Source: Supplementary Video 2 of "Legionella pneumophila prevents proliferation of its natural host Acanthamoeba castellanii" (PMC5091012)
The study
The authors infect the free-living amoeba Acanthamoeba castellanii, a natural host of the bacterium Legionella pneumophila, and ask what infection does to the growth and cell cycle of the host.

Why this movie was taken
It is the infected condition; a companion movie shows uninfected amoebae. A. castellanii ATCC 30010 were infected for 2 h with L. pneumophila Paris carrying a GFP plasmid (strain G_EP10), at 20 bacteria per amoeba. Single panel: amoebae are unlabelled and seen in transmitted light (grey); green is GFP made by the bacteria. Amoebae with and without green signal are present in the same field. Spinning disk microscope, 40x objective, 30 °C. Filming started 16 h after the end of infection and ran for about 17 h. The methods give one image every 30 s, but the file has only about 341 distinct frames, so the interval between them is uncertain. 0.33 µm per pixel, so the field is about 169 µm wide if not rescaled; no scale bar or clock.

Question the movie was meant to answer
How do amoebae with green bacteria behave over time, including whether they divide, compared with amoebae without green signal?

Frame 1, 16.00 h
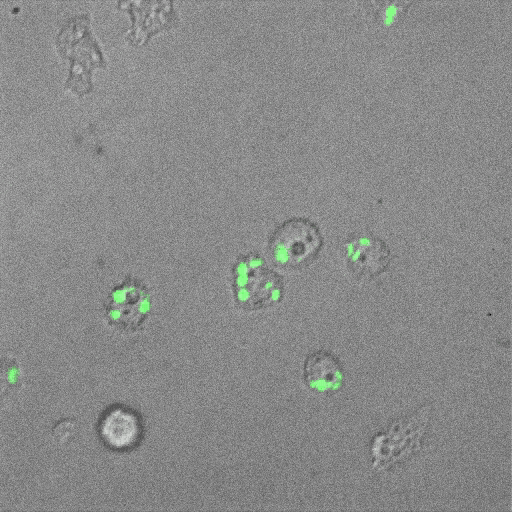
Acanthamoeba castellanii is a crawling predator: actin-driven protrusions carry it over the surface, it engulfs bacteria into phagosomes, pumps out water with a contractile vacuole, and multiplies by rounding up and splitting in two. Legionella turns that feeding route into a niche. In other work, its Dot/Icm secretion system injects effectors that keep the phagosome from being digested and convert it into an ER-associated vacuole where the bacteria replicate, eventually killing and leaving the host. The experiment asks whether an amoeba carrying this load can still divide, with GFP-free neighbours in the same dish as the comparison.

At 16 h, infection is well established. Five whole amoebae, plus two at the field edges, hold GFP in compact patches up to about 4 µm across, larger than one bacterium, so these are probably vacuoles packed with progeny; several separate patches in one host suggest more than one vacuole. These hosts are rounded, about 15 µm wide, and some show a dark round body that is probably the nucleolus. Three GFP-free amoebae are instead flattened, irregular and full of vacuoles, as in feeding, migrating trophozoites. One bright, spherical GFP-free cell could be preparing to divide, encysting or dying; later frames must decide.

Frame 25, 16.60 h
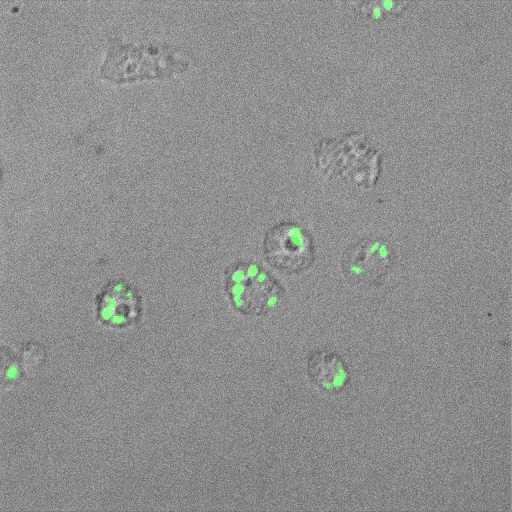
The infected amoebae have largely stopped travelling, but their interiors are still alive and moving. The attached GFP-positive hosts stay within a few micrometres of where they began, while their bacterial patches are carried around the cell. In the upper cell of the touching pair, one large patch circles about half-way round the dark nuclear body, so the compartment is not fixed in place. Cytoplasmic streaming, or rotation of a weakly anchored cell, probably moves it. Changes in patch size are within frame-to-frame flicker and do not show bacterial growth.

GFP-free trophozoites keep crawling: one leaves the field, and another enters and crosses more than 60 µm, constantly reshaping, so the culture conditions still support migration. Infection has probably impaired adhesion or protrusion rather than all motility.

The bright sphere noted earlier as GFP-free does carry GFP. It glides out of the field, round and undivided, probably detached and drifting. No amoeba visibly divides.

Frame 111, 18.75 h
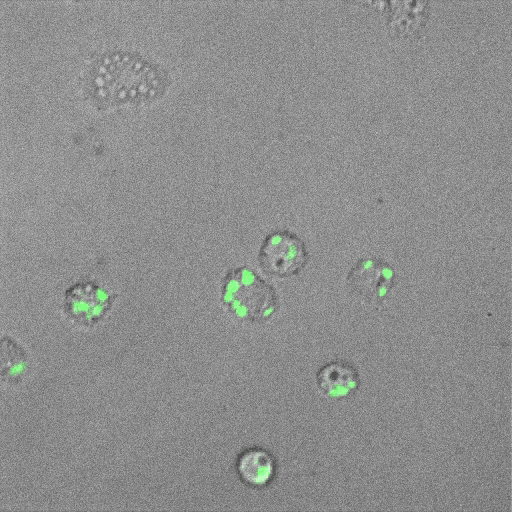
The infected amoebae hold their bacterial load without dividing. All five central hosts keep their GFP patches for about two hours, and the touching pair is still just two cells. That is short compared with an amoeba growth cycle, so it does not yet show arrest. Their patches keep changing position around the nuclear region, so the cytoplasm or the whole cell is still turning over. In the upper cell of the pair, the large patch gives way to a smaller, speckled one, probably by shifting focal plane or breaking up rather than by loss of bacteria.

Motility is reduced rather than abolished: the larger left host creeps about 10 µm. GFP-free trophozoites keep entering and leaving. At 17.40–17.60 h two of them press on this left host and on the pair; the left host briefly becomes rounder and brighter, then flattens again, so contact can disturb an infected cell without freeing it. Trophozoites that narrow to a waist at 17.30 and 17.70 h gather back into one body within minutes, so these were crawling shapes, not cytokinesis. A broad GFP-free trophozoite of about 640 µm², larger than the usual 430 µm² or so, stops travelling at about 18.60 h and holds its vacuoles in a ring; it could be resting or preparing to divide.

A bright GFP-positive sphere enters at 18.70 h, undivided. It is probably another loosely attached host, because the earlier sphere drifted out on the opposite side of the field.

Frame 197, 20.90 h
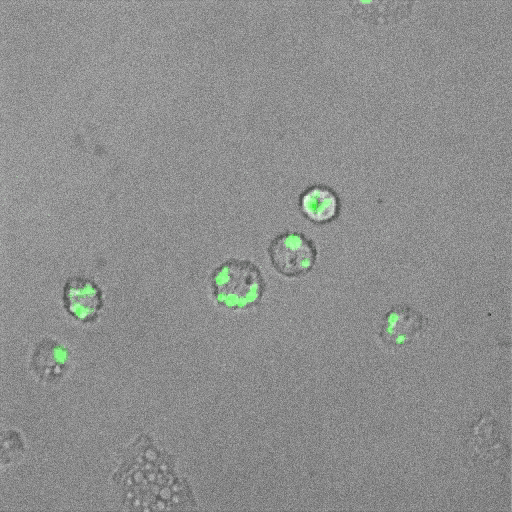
A GFP-free amoeba divides, while no infected host does. The broad trophozoite that stopped at 18.60 h stays almost still until 18.90 h with its vacuoles ringed around a clear centre, then constricts at 18.95 h, forms two vacuole-filled halves by 19.00 h and separates by 19.15 h. The cell covers about 665 µm² as it constricts, no more than just before, so no second amoeba has joined it; the daughters, about 340–400 µm² once apart, crawl off in different directions. Stopping, cleaving and leaving within about half an hour is what cytokinesis looks like here, so the dish supports division.

One infected host loses its hold. Trophozoites press on the lowest attached host from 19.50 h, and by 19.65 h it is a bright, sharp-edged sphere with its GFP inside. It drifts past the former pair and above its upper cell, about 50 µm or more in all. Contact comes first, but its causal role is not shown; death or encystment is not excluded. Other GFP-positive spheres cross on nearly parallel paths at about 2.6–3 µm/min, which suggests flow.

The touching cells move a few micrometres apart, and the right host shifts about 18 µm around contacts with trophozoites, so creeping or a push could explain the move. The large patch in the pair's upper cell is back by 18.9 h, favouring rotation or focus over break-up. The small host by the left edge is greyish and spread yet carries GFP, so infection may not always round the host.

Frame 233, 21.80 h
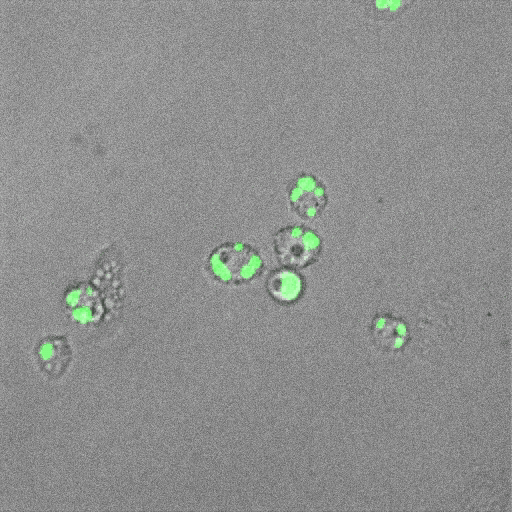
Rounding up and loosening turns out to be reversible. The bright sphere above the former pair settles by 21.2 h into a grey, attached cell with several separate GFP patches, and it stays there. Death or encystment is therefore unlikely for that host, and intermittent adhesion fits better.

A second sphere drifts in, first out of focus and so probably above the surface, then travels about 90 µm to rest against the former pair. GFP fills over half of it beside a dark round body, probably the nucleus displaced by a large bacterial vacuole, as expected late in infection. It does not burst.

No infected host divides. The smaller central host, the former upper cell of the pair, keeps a single dark nucleolus-like body, which fits interphase, since the nucleolus disperses during Acanthamoeba mitosis.

GFP-free trophozoites still crawl. One presses against the larger central host, which becomes oval and shifts about 5 µm; by 21.8 h one, perhaps the same, touches the larger left host. These contacts strengthen the case that neighbours push infected cells, and neither host is engulfed.

The small left host has become better visible away from the field edge, still one cell with one main patch of about 17 µm².

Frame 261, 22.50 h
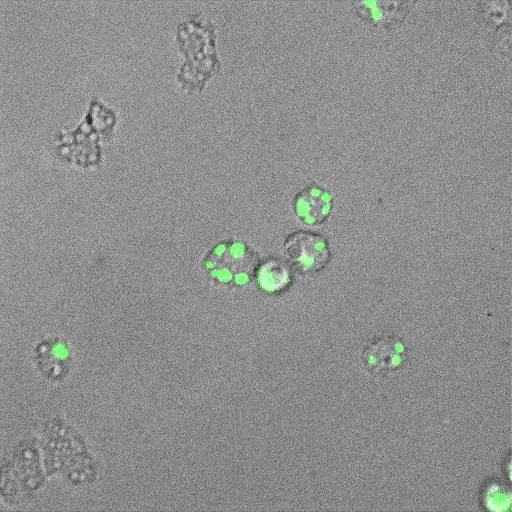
Infected hosts are gripping the dish so weakly that contact with a passing trophozoite may be enough to release them. The larger left host touched at 21.8 h turns into a bright, sharp-edged sphere within minutes and moves about 35 µm to the field edge, still carrying its bacteria, before disappearing. Contact precedes the release, but spontaneous rounding is possible. A trophozoite then passes beside and beneath the central cluster; the smaller central host brightens at 22.05–22.15 h, then spreads grey again by 22.4 h, another reversible rounding.

The bacteria-filled sphere stays intact beside the cluster, while its dark body shifts relative to the GFP mass, probably as the cell rolls. The smaller central host's nucleolus-like body becomes indistinct, but moving patches and focus explain this better than mitosis, since no division follows. No infected host divides, and two more GFP-positive spheres enter.

The two GFP-free trophozoites now side by side arrived separately, so adjacency is not evidence of division. A narrow-waisted one nearby is still a single cell.

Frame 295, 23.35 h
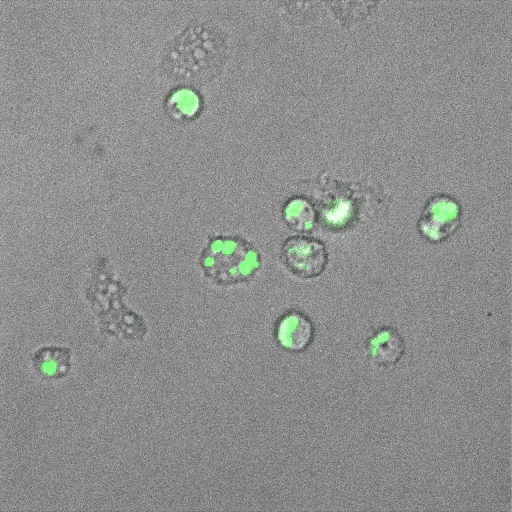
The detached infected hosts are probably being carried by the medium rather than crawling. Three GFP-loaded spheres entering from the lower right all travel the same general way, one by about 80 µm, and the bacteria-filled sphere leaves the cluster after 22.93 h in the same upward sense, while attached hosts stay nearby. All four remain intact and undivided, so losing adhesion could spread bacteria without host motility or lysis.

A bright sphere without visible GFP also drifts through the upper right, so rounding and detachment may not be exclusive to infected hosts.

The narrow-waisted GFP-free trophozoite gathers into one compact cell, then stretches and crawls away, so its waist was a change of shape, not cytokinesis. By 23.35 h another trophozoite has spread around or under a drifting sphere. That could be contact, crawling beneath it or attempted engulfment; uptake is not shown. The adjacent upper host becomes smaller and brighter, another probable contact-linked rounding.

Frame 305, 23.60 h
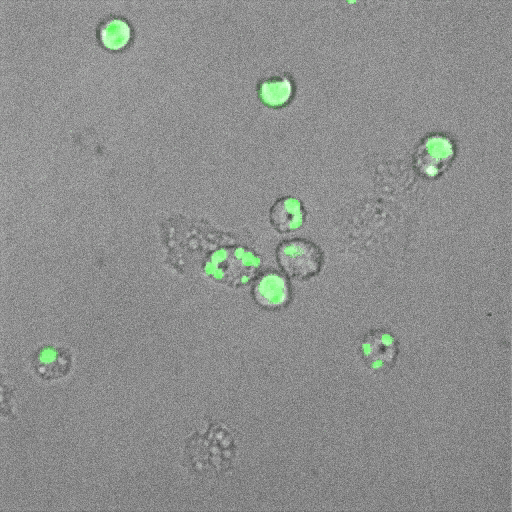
The trophozoite that had spread around a drifting infected cell does not eat it. By 23.40 h the GFP-filled sphere is free and moving, while the amoeba stays spread nearby without visible GFP, so crawling beneath it or a failed grip fits better than uptake. The freed sphere and the one near the top edge then travel about 45 and 30 µm in the same general direction, which strengthens the case for passive drift. A third takes a similar path until it lodges against the central cluster.

Contact does not always dislodge a host: a GFP-free trophozoite presses against the larger central host, which stays attached. Its right neighbour pushes out a short, pointed bulge at 23.55 h and loses it by 23.60 h, so its cortex can still deform. That host's GFP is fine-grained and shifts between frames, perhaps because bacteria are moving inside it, although focus could contribute.

In the lower-right host, an arc of GFP resolves into three patches around the nucleolus-like body, probably through rotation or vacuoles moving apart. No amoeba divides.

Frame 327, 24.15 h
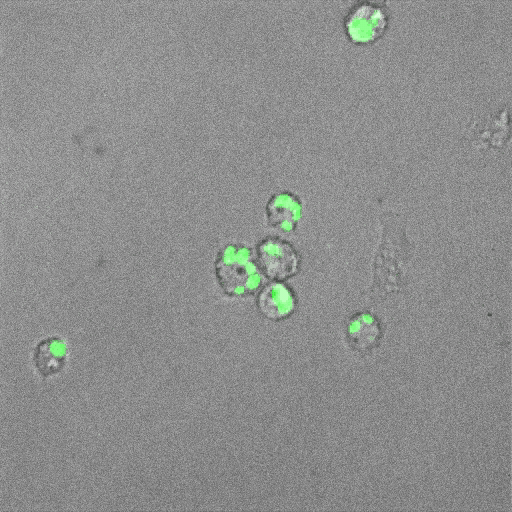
Attached infected hosts withstand a run of encounters with GFP-free trophozoites, which weakens the earlier idea that a passing touch is enough to release them. The trophozoite beside the larger central host crawls off, and that host rounds up again, so its oval shape was probably the push. The crawler then passes the left host, which stays put. Another presses the lower-right host, which briefly flattens and shifts about 8 µm. A third touches the right cluster host, which moves about 7 µm toward its neighbours. None is engulfed or released, so adhesion is probably weak but variable between hosts.

Two GFP-filled spheres drift out of the field. The third moves about 50 µm along a similar path but slows after 23.9 h, perhaps starting to grip the surface. The sphere lodged in the cluster shows its GFP mass alternately broad and crescent-like, which fits a large vacuole seen from changing angles, not bacterial loss. No amoeba lyses or divides.

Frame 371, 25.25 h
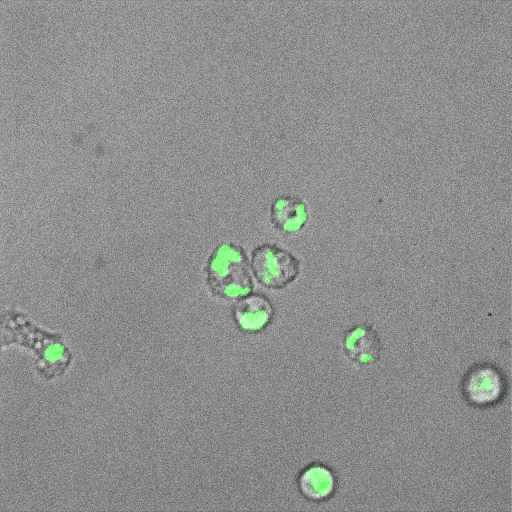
The infected hosts stay undivided for another hour while their bacterial load is rearranged. In the right cluster host, GFP changes from one compact patch into a fine-grained, irregular band through the cell, and it stays spread over several frames. The bacteria may be dispersing from a packed vacuole, perhaps as it breaks down late in infection, though focus or a moving vacuole could give the same look. In the upper host, patches shift around a persistent nucleolus-like body, as in interphase.

Two tiny GFP specks lie outside the hosts at 24.52 h only; they could be free bacteria, but no host lyses. The lodged sphere shifts about 8 µm along the cluster, still packed and intact. The sphere thought to be starting to grip leaves the field instead, and two more GFP-loaded spheres appear by 25.25 h.

Another trophozoite touches the lower-right host without freeing it. A vacuolated one then reaches the left host; their outlines merge, but the host's GFP patch stays in place, so contact or overlap is likelier than uptake.

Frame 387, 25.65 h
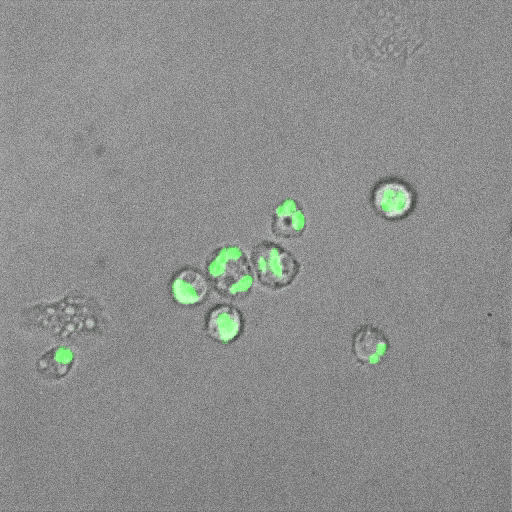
The drifting infected hosts behave as passive cargo. The two GFP-loaded spheres travel about 60 and 70 µm along nearly parallel paths, which best fits flow, until one stops beneath the larger central host. The sphere already lodged there slides or rolls about 20 µm around that host's edge, still intact. The other sphere loses visible GFP around 25.45–25.57 h and shows it again by 25.65 h, probably as its bacteria leave and re-enter focus. The GFP-free sphere noted at 23.35 h may therefore have been infected, so it is weak evidence that uninfected cells round up.

The trophozoite overlapping the left host withdraws by 25.33 h, leaving host and bacteria outside it, so uptake did not occur. A GFP-free trophozoite later crawls in beside that host, which stays attached.

Patches swing around the lower-right host. In the right cluster host, GFP resolves into two elongated bodies rather than dispersing further, weakening the vacuole-breakdown reading. No amoeba divides or lyses.

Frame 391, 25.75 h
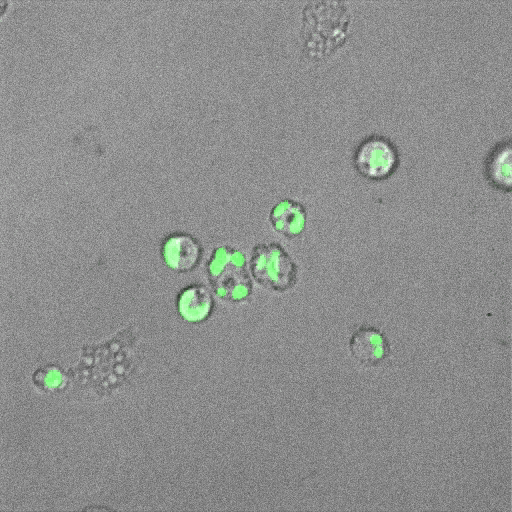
The drifting infected hosts keep behaving as passive cargo: the two GFP-filled spheres resting against the larger central host shift about 11–12 µm along its edge, while the free sphere to the right moves about 15 µm the same general way. Shared flow fits best. In the lower resting sphere the GFP turns from a compact mass into a thick crescent around a dark region, probably because rolling shows a large, bacteria-packed compartment from another angle. It stays intact, and another GFP-loaded sphere drifts in at the right edge.

The GFP-free trophozoite crawls about 20 µm, meeting the left host on the way. That host becomes more compact and shifts about 5 µm but keeps its bacteria and is neither released nor engulfed.

In the upper host, patches spread around a steady nucleolus-like body, so bacterial compartments are probably moving within the cell. The right cluster host gains a shallow notch in its outline, more likely cortical deformation than a furrow so far. No amoeba divides.

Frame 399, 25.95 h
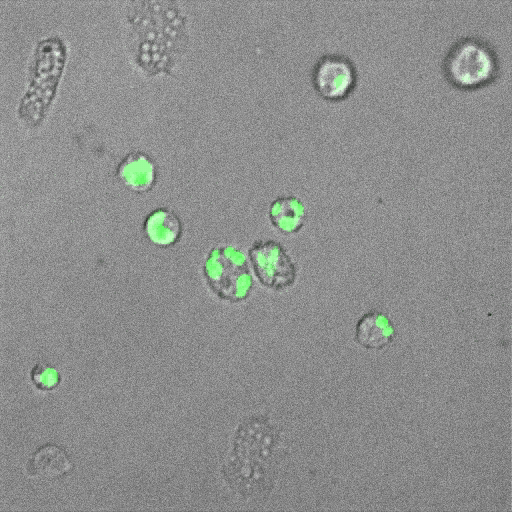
The loosened hosts are being carried by flow, and the resting spheres were never firmly bound to the central host. Both slide off its edge and continue as single intact cells, while the two spheres to the right travel with them. All four GFP-loaded spheres move about 27–36 µm along nearly parallel paths, the clearest support so far for passive drift. The GFP-free trophozoites instead crawl in different directions: one leaves the left host and covers about 55 µm against the drift, stretching and spreading again, while another crosses the top edge. Actin-driven crawling therefore still works in these neighbours.

The attached hosts hold on, shifting about 5 µm or less. In the central host, GFP patches regroup around a nucleolus-like body that stays visible, consistent with interphase. The right cluster host's notch smooths out without deepening, so it was cortical deformation rather than a furrow. The drifting spheres' GFP changes between crescent and broad mass, probably as they roll. No amoeba divides or lyses.

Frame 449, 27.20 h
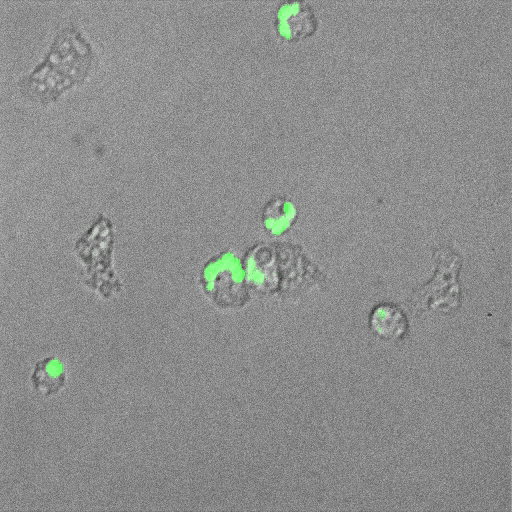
Detached hosts can take hold again: the upper drifting sphere moves about 26 µm alongside the others, then stays by the top edge from 26.15 h and turns into a grey, slightly lobed cell with GFP patches around its rim. Its neighbours drift on out of view, so flow alone does not explain the stop; adhesion probably recovered, a second case of reversible rounding.

The attached hosts remain single. Patches in the larger central host spread into a near-ring, then gather into one arc, while the upper host keeps its dark nucleolus-like body through most of the interval, as in interphase. The lower-right host starts to round up, its outline sharpening from about 26.5 h before any trophozoite has come near, so rounding can also be spontaneous. Its GFP shrinks, vanishes at 27.00 h and faintly returns. Focus or rotation is likelier than bacterial loss, so one dark frame does not prove a cell uninfected.

GFP-free trophozoites leave, then crawl back in. One enters at the right at 26.75 h, crosses to the cluster by 27.10 h and at 27.20 h presses against the right cluster host as a granular, tapered body, GFP staying on the host's side. This is an arriving trophozoite, neither a daughter nor a cell that has swallowed the host.

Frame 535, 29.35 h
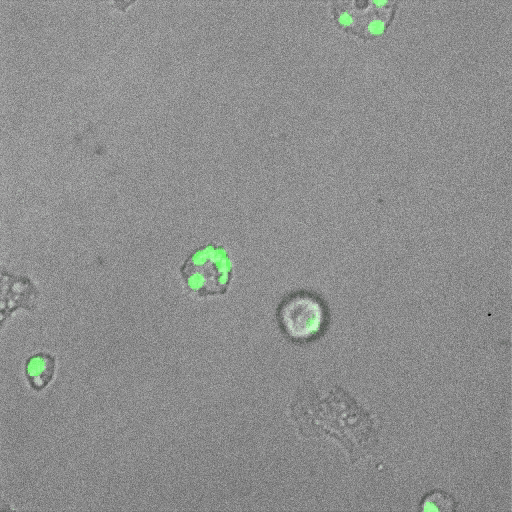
The central cluster breaks apart as infected hosts round up just after trophozoites touch them. The trophozoite at the right cluster host presses on it until that host becomes a bright sphere at 27.25 h; another reaches the upper host at 27.40–27.45 h, and it rounds at 27.50 h. The two spheres lie side by side but are not daughters. Both drift about 34 µm in the usual direction by 27.90 h, then leave. The reattached host at the top edge also rounds under trophozoites at 27.70–27.75 h and drifts out, losing its recovered grip. The lower-right host instead finishes the rounding it began alone and floats away from 27.75 h, showing GFP again. Contact may trigger release but is not always needed.

The larger central host stays attached and single, even when touched at 28.62 h, while its patches rearrange. GFP covers about 90–100 µm² of it by 28–29 h, against about 40 µm² at 16–17 h, and the small left host's patch has reached about 30 µm². Bacterial growth is the likely reason, though brighter bacteria would also enlarge the area.

A grey, rounded amoeba with only tiny GFP specks drifts in at 27.9 h, settles against the small left host, then re-spreads and crawls out, so a lightly infected amoeba may keep its motility. Another flattened host about 20 µm wide arrives at the top edge with three patches, so infection does not always prevent spreading. A new sphere with faint GFP drifts about 44 µm after 29.00 h. No amoeba visibly divides or lyses.

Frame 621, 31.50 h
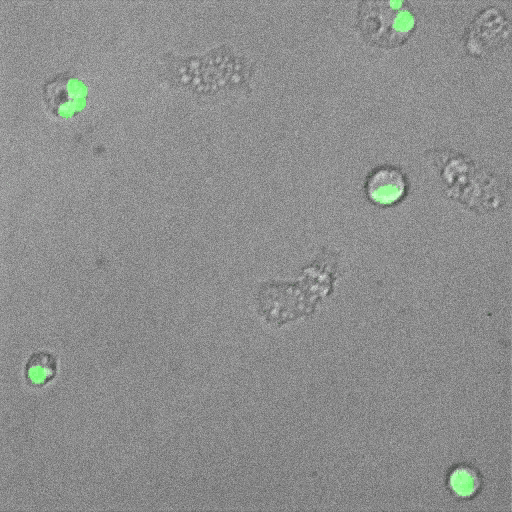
The last central host finally loses its grip, then gets it back. It survives one trophozoite contact at 29.85 h, only becoming oval. A second trophozoite presses on it from 30.10 h, and by 30.25 h it is a bright sphere. Several trophozoites then spread around or beneath it until 30.45 h, but it drifts free by 30.50 h, so it was not eaten. It is the same cell: one GFP-loaded body is present in every frame, moving no more than about 12 µm between frames. It drifts up to about 55 µm or more, nearly stops from 30.85 h and by 31.50 h is grey again beside a dark nucleolus-like body. This suggests that adhesion falters without the host dying.

A different lower-right host, settled at the lower edge since about 29 h, meets a trophozoite at 31.10 h and is brighter and rounder by 31.15 h, though still near its place. Repeated contact before rounding supports dislodgement of weakly held hosts, but the small left host stays fixed, its single patch holding at about 30 µm².

The top-edge host goes from three patches to two, one larger; vacuoles may have fused or overlapped. Two other GFP-loaded spheres pass through on the usual path. Isolated GFP specks could be free bacteria, though no lysis is seen. GFP-free counts change with crawling traffic, and no division is visible.

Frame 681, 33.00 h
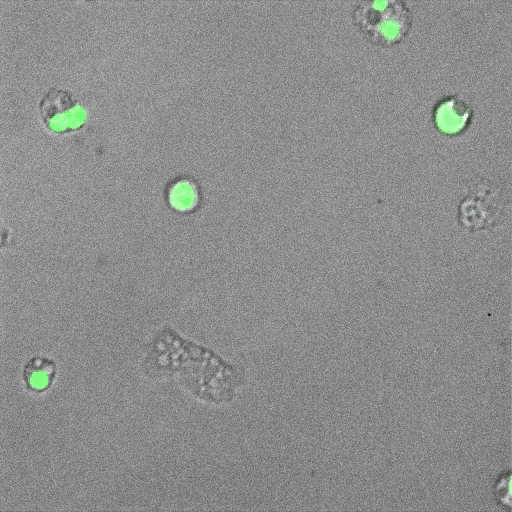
The infected amoebae end the movie still holding their bacteria and undivided. The lower-right host, still in place at 32.00 h with a faint trophozoite beside it, has left its spot by 32.10 h. A sphere, probably that cell, then drifts about 130 µm; it abuts a trophozoite at 32.65–32.80 h but is free by 32.85 h, again not eaten. The top-edge host rounds under contact at 32.40–32.50 h and spreads again by 32.75 h with two patches, so contact does not always free a host. The former central host stays attached while its patches swing around it, supporting recovered adhesion.

A newly arrived sphere is almost filled with GFP except for a dark round body, probably a displaced nucleus or a host vacuole, consistent with a late bacterial load; no lysis is visible. The small left host is still one cell, and its patch now covers about 32 µm², nearly twice its area at 20–21 h, so bacteria probably kept multiplying in a host that did not.

A GFP-free trophozoite narrows to a thin waist at 31.90 h but leaves the field before it can be scored; the last broad one has two vacuole groups but no furrow. The central host stays single for the whole 17 h. Well-fed cultures doubled in about 14 h in one study, and in 7–9 h with added sugar sources [PMC9511172], so a division block is plausible, although one cell barely exceeds one such cycle. Crawling GFP-free cells cross the field too quickly to provide a matched division rate.

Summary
*Legionella* lives inside an amoeba that normally eats bacteria. In other work, its secreted effectors turn the phagosome into a replicative vacuole, and infected *A. castellanii* round up from about 16 h while wild-type bacteria keep multiplying [PMC7468528]. At 16.00 h, infected hosts are rounded and mostly stationary, with GFP-labelled bacteria in separate patches that are probably packed vacuoles. The patches keep moving around the nuclear region. GFP-free trophozoites crawl and reshape throughout, and one divides at 18.95–19.15 h.

Infected hosts grip weakly and intermittently. Many round into bright spheres that drift the same way all through the movie at about 2–3 µm/min, as if carried by flow. Some settle again by 21.2 h, after 26.15 h and by 31.50 h. Trophozoite contact often precedes rounding (19.65, 21.85, 27.25, 27.50, 27.75, 30.25 h), but many contacts at 23.60–25.25 h release no host and the lower-right host rounds alone at about 26.5 h. The bacterial load rises in the two longest-followed hosts. No lysis was seen.

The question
Largely answered for this field. No GFP-positive amoeba divides in any frame. The larger central host and the small left host both stay single from 16.00 to 33.00 h; the central one remains recognisable through its release at 30.25 h and reattachment. GFP-positive hosts mainly stay put, round up or drift, while GFP-free cells crawl, and one GFP-free cell stops, cleaves and separates into two crawling daughters.

This fits a division block, which agrees with reduced proliferation and falling cell-cycle transcripts in infected *A. castellanii* [PMC7468528]. The comparison remains thin: roughly 80 amoeba-hours with GFP give no division and roughly 40 without GFP give one. GFP-free cells leave too quickly to follow, and lack of GFP does not prove lack of infection. The movie cannot identify a cell-cycle stage. The companion movie's uninfected amoebae are nearly all flat and crawling, and its legend reports cytokinesis figures.

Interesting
1. Infected hosts lose and regain adhesion (21.2, 26.15–27.75, 30.25–31.50 h). Drift could therefore spread bacteria without host crawling. *Legionella* is known to inhibit migration of infected phagocytes through its secretion system [PMC4568765]; weakened adhesion is my guess. I am fairly sure of the reversibility, less of the cause. Measure detachment under controlled flow with uninfected, wild-type and Dot/Icm-mutant infections, and image F-actin.

2. Trophozoites press on or spread around infected hosts, yet none is seen eating one (23.35–23.60, 30.25–30.50, 32.65–32.85 h). Hosts may be too large or poorly recognised, or trophozoites may simply dislodge them. Confidence is moderate for no uptake, low for any mechanism. Offer labelled infected and uninfected rounded amoebae and score contact, uptake and release.

3. Bacteria seem to multiply in hosts that do not. The small left host's patch grows from about 17 µm² at 20–21 h to 32 µm² at 32–33 h, flattening after 28 h, and GFP in the central host about doubles between 16 and 29 h; the upper host shows little change from 21 to 27 h. Some hosts may run out of nutrients or space. Confidence is moderate, because area also depends on brightness and viewing angle. Test with three-dimensional imaging, a bacterial growth-phase reporter and a host viability dye.

